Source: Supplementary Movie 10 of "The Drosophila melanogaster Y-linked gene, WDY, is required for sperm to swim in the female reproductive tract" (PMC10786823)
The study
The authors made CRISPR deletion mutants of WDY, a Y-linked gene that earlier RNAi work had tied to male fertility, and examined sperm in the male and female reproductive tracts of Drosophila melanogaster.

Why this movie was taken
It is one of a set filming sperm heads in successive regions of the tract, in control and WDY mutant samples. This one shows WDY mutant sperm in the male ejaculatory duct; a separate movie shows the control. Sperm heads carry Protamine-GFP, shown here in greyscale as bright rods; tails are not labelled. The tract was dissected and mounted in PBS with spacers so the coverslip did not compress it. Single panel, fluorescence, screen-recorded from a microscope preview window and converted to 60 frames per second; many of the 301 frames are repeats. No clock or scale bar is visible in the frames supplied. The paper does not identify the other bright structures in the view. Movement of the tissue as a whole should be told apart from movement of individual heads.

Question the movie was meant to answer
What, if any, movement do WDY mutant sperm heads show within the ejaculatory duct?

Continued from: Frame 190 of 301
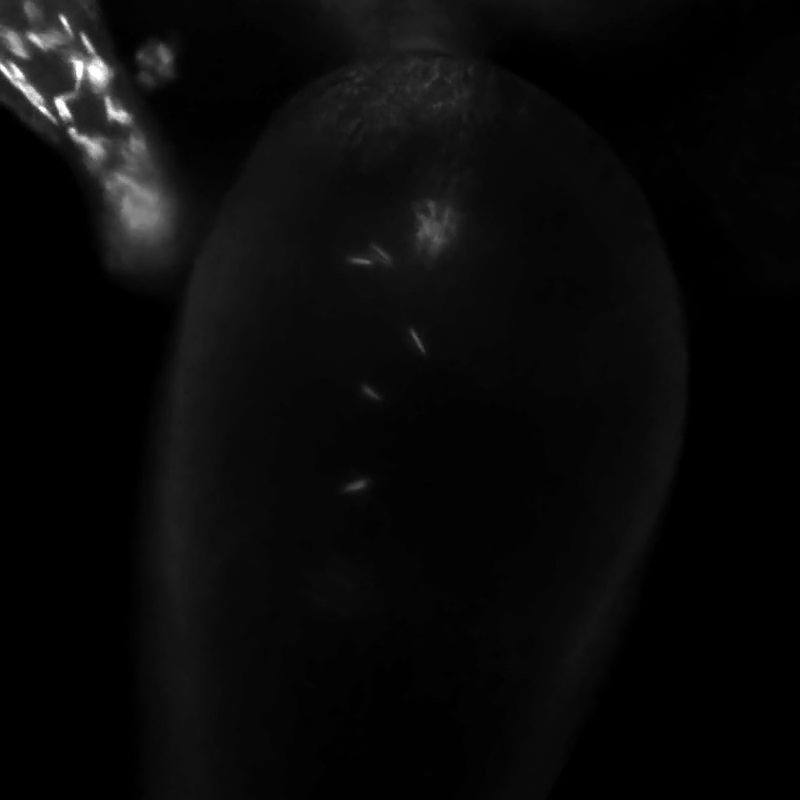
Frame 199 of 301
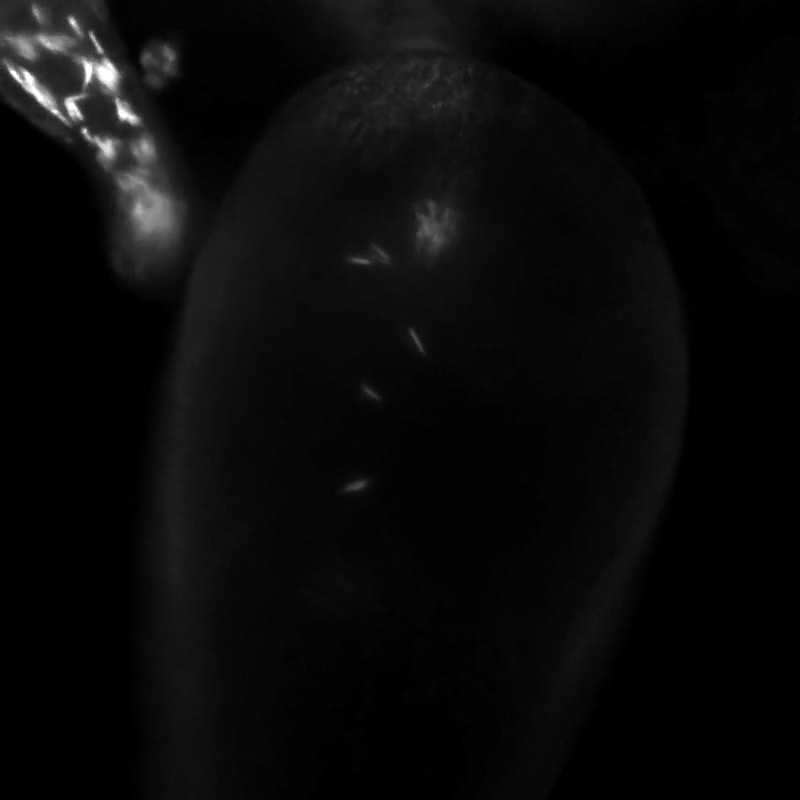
The neighbouring organ swings toward the duct nearly as one piece, and the lengthening seen just before largely stops. Its upper pieces, the frame around its dark gap, the neck and the core of the tip all shift by similar amounts. Muscle or recoil farther up, out of view, is therefore probably turning the whole segment, as I proposed for its last withdrawal, with little local shortening. The second advance came with strong shortening, and this one reaches nearly the same speed without it, so the sideways swing and the change in length can be separated. The neck resolves into separate pieces and a dark notch appears in the core, consistent with turning in depth. Such detail now emerges during movement toward the duct, so it is less tightly tied to withdrawal than I suggested. The small cluster again follows by less.

The five WDY mutant heads keep their angles and spacing, and the tuft and duct wall stay put. Movement next door still neither carries the heads nor coincides with detectable movement of their own.

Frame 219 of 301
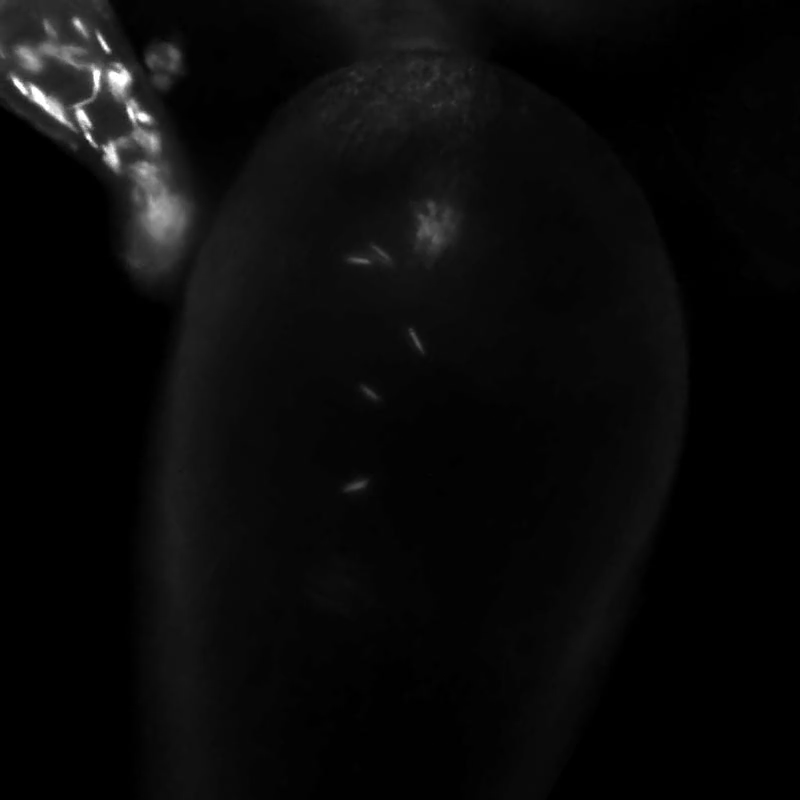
The neighbouring organ swings closer to the duct after an initial hold, with little change in the length of its lower part. The upper pieces and the tip move sideways by similar amounts in small steps, which fits continued turning by muscle or recoil farther up. The left-hand edge of the neck, away from the duct, lags and slides down instead, so the organ bends a little as it turns. Its upper pieces also slide slightly toward the tip, but the neck keeps its distance from the core, so this is probably tilting in depth or bending rather than a new contraction of the lower part.

The core's dark notch fades as a continuous strand appears between two dark gaps. That shared border looks more like material between folds or large cells than contents around one open lumen, but the organ remains unidentified. The small cluster follows by less.

The five WDY mutant heads keep their angles and spacing, and the tuft and duct wall hold still. The organ's closer approach neither carries the heads nor coincides with detectable movement of their own.

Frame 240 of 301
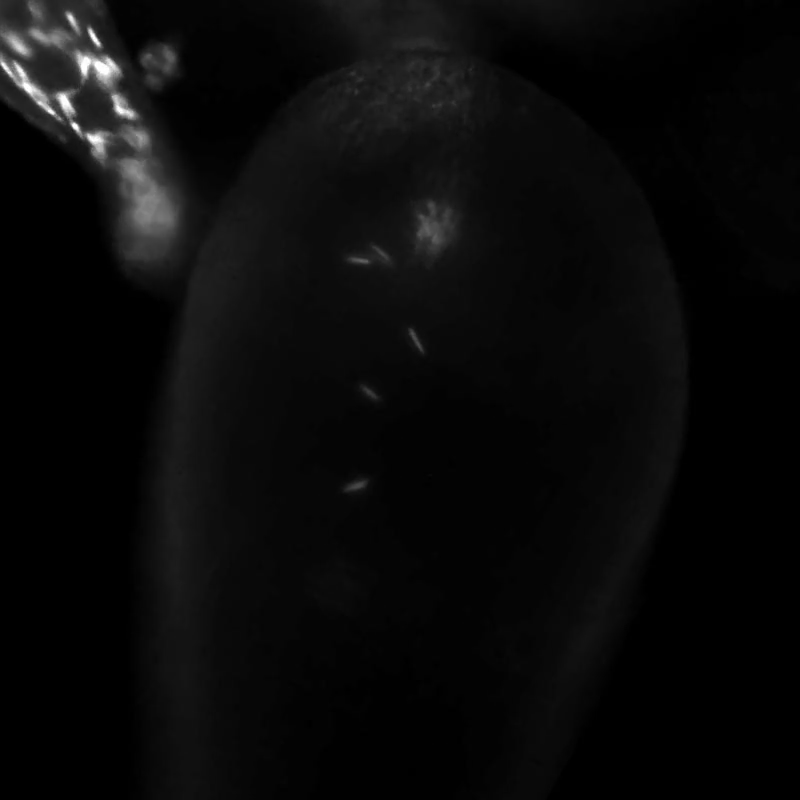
The neighbouring organ pauses at its closest approach of this swing, then reverses and withdraws in small steps. Its pieces, neck and tip all draw away and slightly upward. The pieces bordering the dark gaps move somewhat farther than the core of the tip, so the lower segment stretches by somewhat less than a tenth. This fits another mostly whole-segment swing, probably driven by muscle or recoil farther up, with only slight stretching of the neck. The strand between the two gaps thins while the upper gap rounds and pieces around it thicken, and the core becomes more evenly bright, all of which could come from folding or turning in depth. The small cluster follows by less and changes outline, as if rolling.

The five WDY mutant heads keep their angles and spacing, and the tuft and duct wall stay put. The heads again show no detectable active movement or transport as the organ changes direction, though tail beating remains untested.

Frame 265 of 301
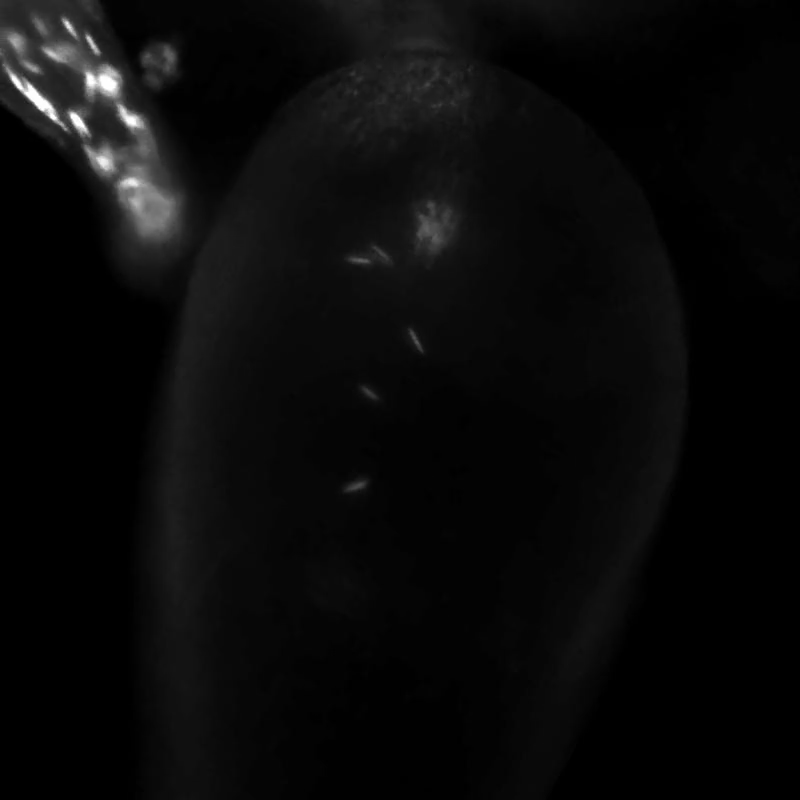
The neighbouring organ finishes its withdrawal and then reverses, making another advance in small steps. Its pieces and tip first draw slightly away from the duct, then slide down and back toward it. The pieces bordering the lower dark gap travel farther than the core of the tip, so the segment between them shortens modestly. Lengthwise muscle pulling along a segment that is also swinging would explain this, although tilting could foreshorten it.

The core becomes compact with a brighter rim while the tissue around it dims. The rim emerges around the turnaround and then sharpens during the advance, so it does not depend on direction as I first proposed. Either a folded or hollow part is turning into focus or the core is being compressed. The small cluster drifts out and back with the organ, again by less.

The five WDY mutant heads keep their angles and spacing, and the tuft and duct wall hold still, so another full reversal next door neither carries the heads nor coincides with detectable movement of their own.

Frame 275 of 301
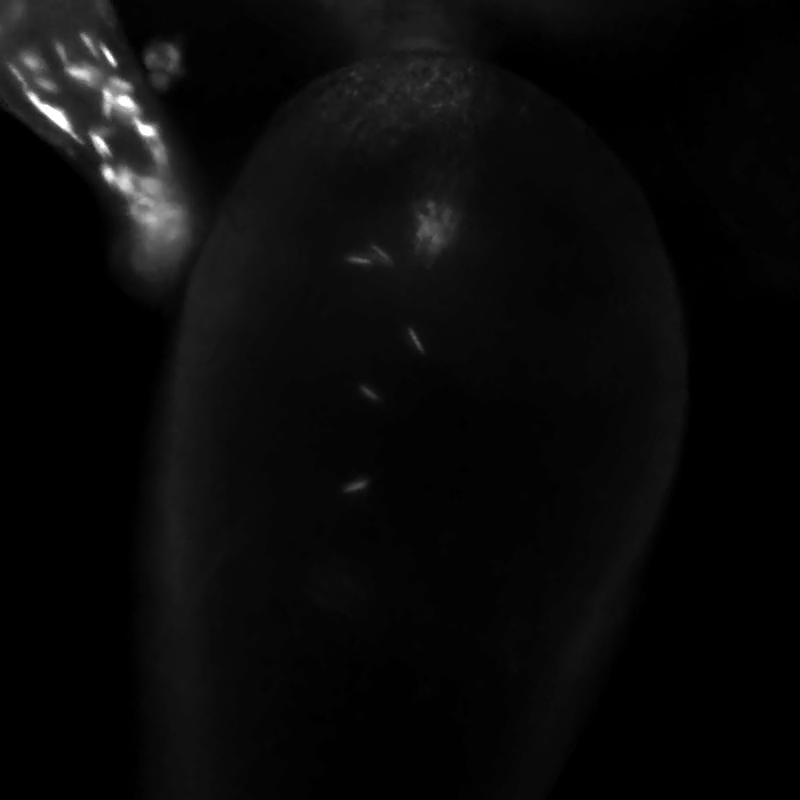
The neighbouring organ continues its advance after a brief hold, probably of repeated images, and its lower part shortens again. Its strands slide down and toward the duct in two similar steps, while the tip follows by roughly three-quarters as much. The neck is therefore pushed into the core of the tip, and the two merge. Lengthwise muscle pulling on a swinging segment would explain this, although tilting could still foreshorten it. The dark gap just above the neck lengthens, so shortening is concentrated near the tip rather than spread evenly. The core's bright rim breaks up in the first of these steps, before the displacement is complete. That favours turning or refolding in depth over the simple compression I offered as an alternative. The small cluster again follows by much less.

The five WDY mutant heads keep their angles and spacing, and the tuft and duct wall hold still. This renewed advance neither carries the heads nor coincides with detectable movement of their own.

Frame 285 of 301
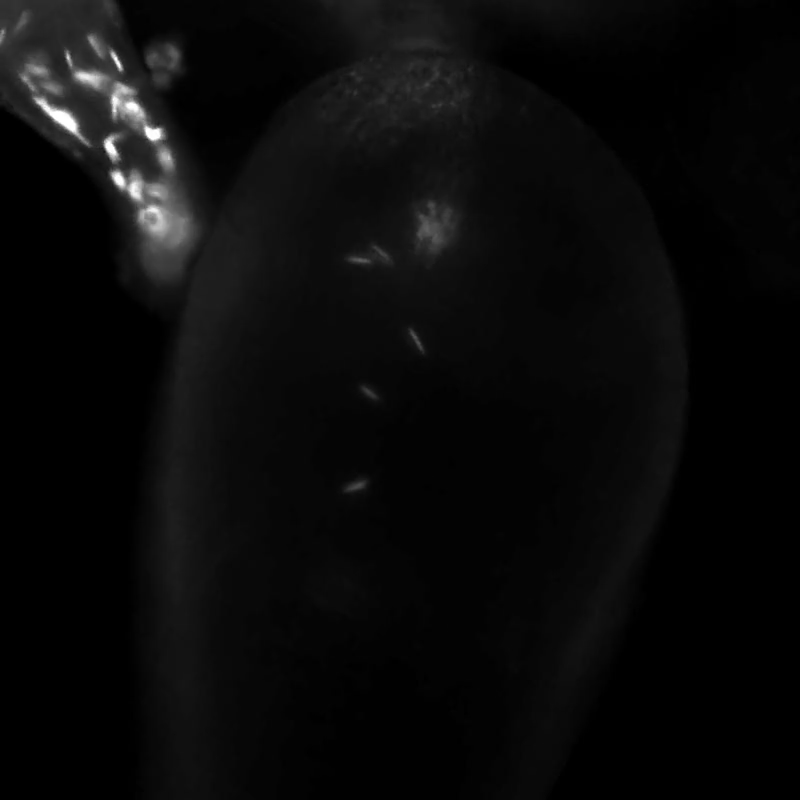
The neighbouring organ keeps advancing toward the duct, but now mostly as one piece, so the shortening near its tip stops. After a hold that is probably repeated images, its strands, neck and core all slide down and sideways by similar amounts in small steps. New bright pieces enter the view behind them, which supports my earlier inference that muscle or recoil farther up is driving the whole segment.

A small, distinct ring emerges in the core while the strands above also sharpen and the neck separates again into pieces. Because this happens without further shortening, the ring is more likely a folded or hollow part turning into focus than tissue being squeezed. The small cluster barely moves, again arguing against a firm attachment.

The tip now lies against the duct, whose outline beside it may flatten very slightly, although the tip's glow blurs that edge. The five WDY mutant heads keep their angles and spacing, so this contact does not stir the lumen. The heads still show neither active movement nor transport.

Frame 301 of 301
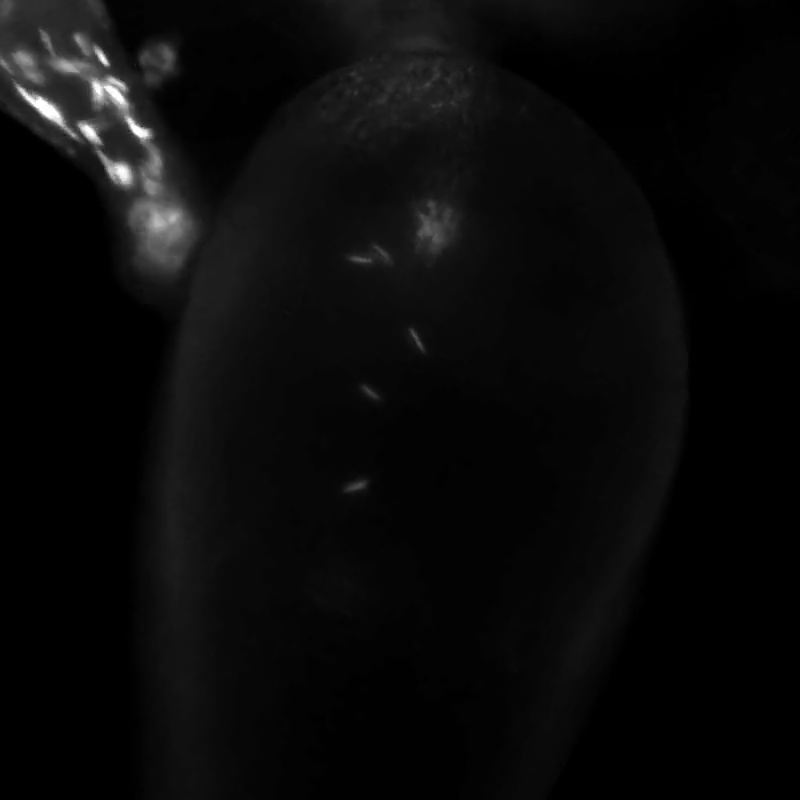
The neighbouring organ ends its advance and begins another withdrawal, stretching as it goes. Its strands and neck pieces first hold, then draw up and away from the duct, mostly in the last few frames, while the tip stays nearly level. Muscle or recoil farther up is probably pulling on this segment as its lower part relaxes. The ring in the tip fades before most of that displacement, and the tip then becomes broad and mottled, which again favours turning or refolding in depth. The small cluster follows by less.

The five WDY mutant heads end the movie within about a tenth of a head length of where they began, at the same angles. Over the whole movie they did sway sideways very slightly, the four nearest the necked end by about a seventh of a head length. They moved in the same direction as each other and the tuft, while the wall moved less, and in this last interval most of the heads drift partly back. A slow shift shared by separate heads is probably passive movement of the contents, not beating. Repeated movement next door suggests the dissected tissue remained active, so general tissue death is an unlikely explanation, although it does not prove the sperm are healthy. These heads show no detectable active movement or net transport. Whether that stillness is caused by losing WDY requires the control, and the unlabelled tails could still beat weakly.

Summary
The ejaculatory duct is a secretory tube wrapped in muscle that carries sperm and seminal fluid toward the ejaculatory bulb. Sperm here could move by beating their tails, or be carried by fluid flow and muscle contraction. Over about 5 s of playback (real time uncertain, about 12 distinct images per second), five Protamine-GFP heads from WDY mutant males stayed in a loose file inside the probable duct, and its wall hardly changed shape.

The unidentified organ beside it kept moving. It swung toward the duct five times, reaching its closest points at about 0.1, 1.0, 2.4, 3.8 and 4.7 s, and withdrew after each. Its lower part also stretched and shortened, most strongly at about 2.2 s, when it was half as long again as when shortened, and back by 2.7 s. Length did not always change with the swing. Repeated reversals with uneven deformation fit muscle activity, probably partly from tissue out of view. None of this visibly stirred the duct's contents, even when the organ's tip lay against the duct near the end.

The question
The WDY mutant heads show no detectable active movement: none swings, rocks or advances, and their angles stay within a few degrees. There is a slow sideways sway, up to about a seventh of a head length in the four heads nearest the necked end. These heads and the tuft shift in the same direction, while the wall moves less. That looks like passive drift of the contents, not beating, and it does not closely follow the neighbour's swings.

The control movie of the duct looks very different. Many crowded Protamine-GFP heads turn and change places there, so that in its upper part images about 0.3 s of playback apart hardly resemble each other, whereas the mutant lumen is almost unchanged over the same interval. Active head movement can therefore be seen with this method, and its absence here fits impaired motility after WDY loss. The limits are one sample of each, far sparser sperm in the mutant view, unlabelled tails and uncertain real time.

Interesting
The neighbouring organ moves repeatedly while the duct wall stays still. Lost nerve input alone would not explain this: in other work, peristaltic waves in the male duct arise spontaneously, persist after its nerves are cut, and start at the seminal vesicle sphincter (PMC12788803). This duct may be between waves, or dissection may have harmed or disconnected that pacemaker. A longer movie of the sphincter and duct with a muscle calcium sensor could test this.

A tuft with radiating pieces sits just inside the necked end of the duct and never changes shape. It could be clumped sperm, or secretion or tissue with its own fluorescence. I am unsure, since its pieces are less distinct than the single heads. DNA and tail labels, and males without Protamine-GFP, would distinguish these.

The heads are few, spaced apart and point different ways, yet they drift only slightly and together. Viscous secretion or tails caught on the wall or each other might link them, or the fluid may simply be still. The control duct holds far more heads in view, so fewer mutant sperm may reach the duct, though one sample of each cannot show that. Tail labelling, tracer beads in the lumen and sperm counts in control and mutant ducts could test these guesses.

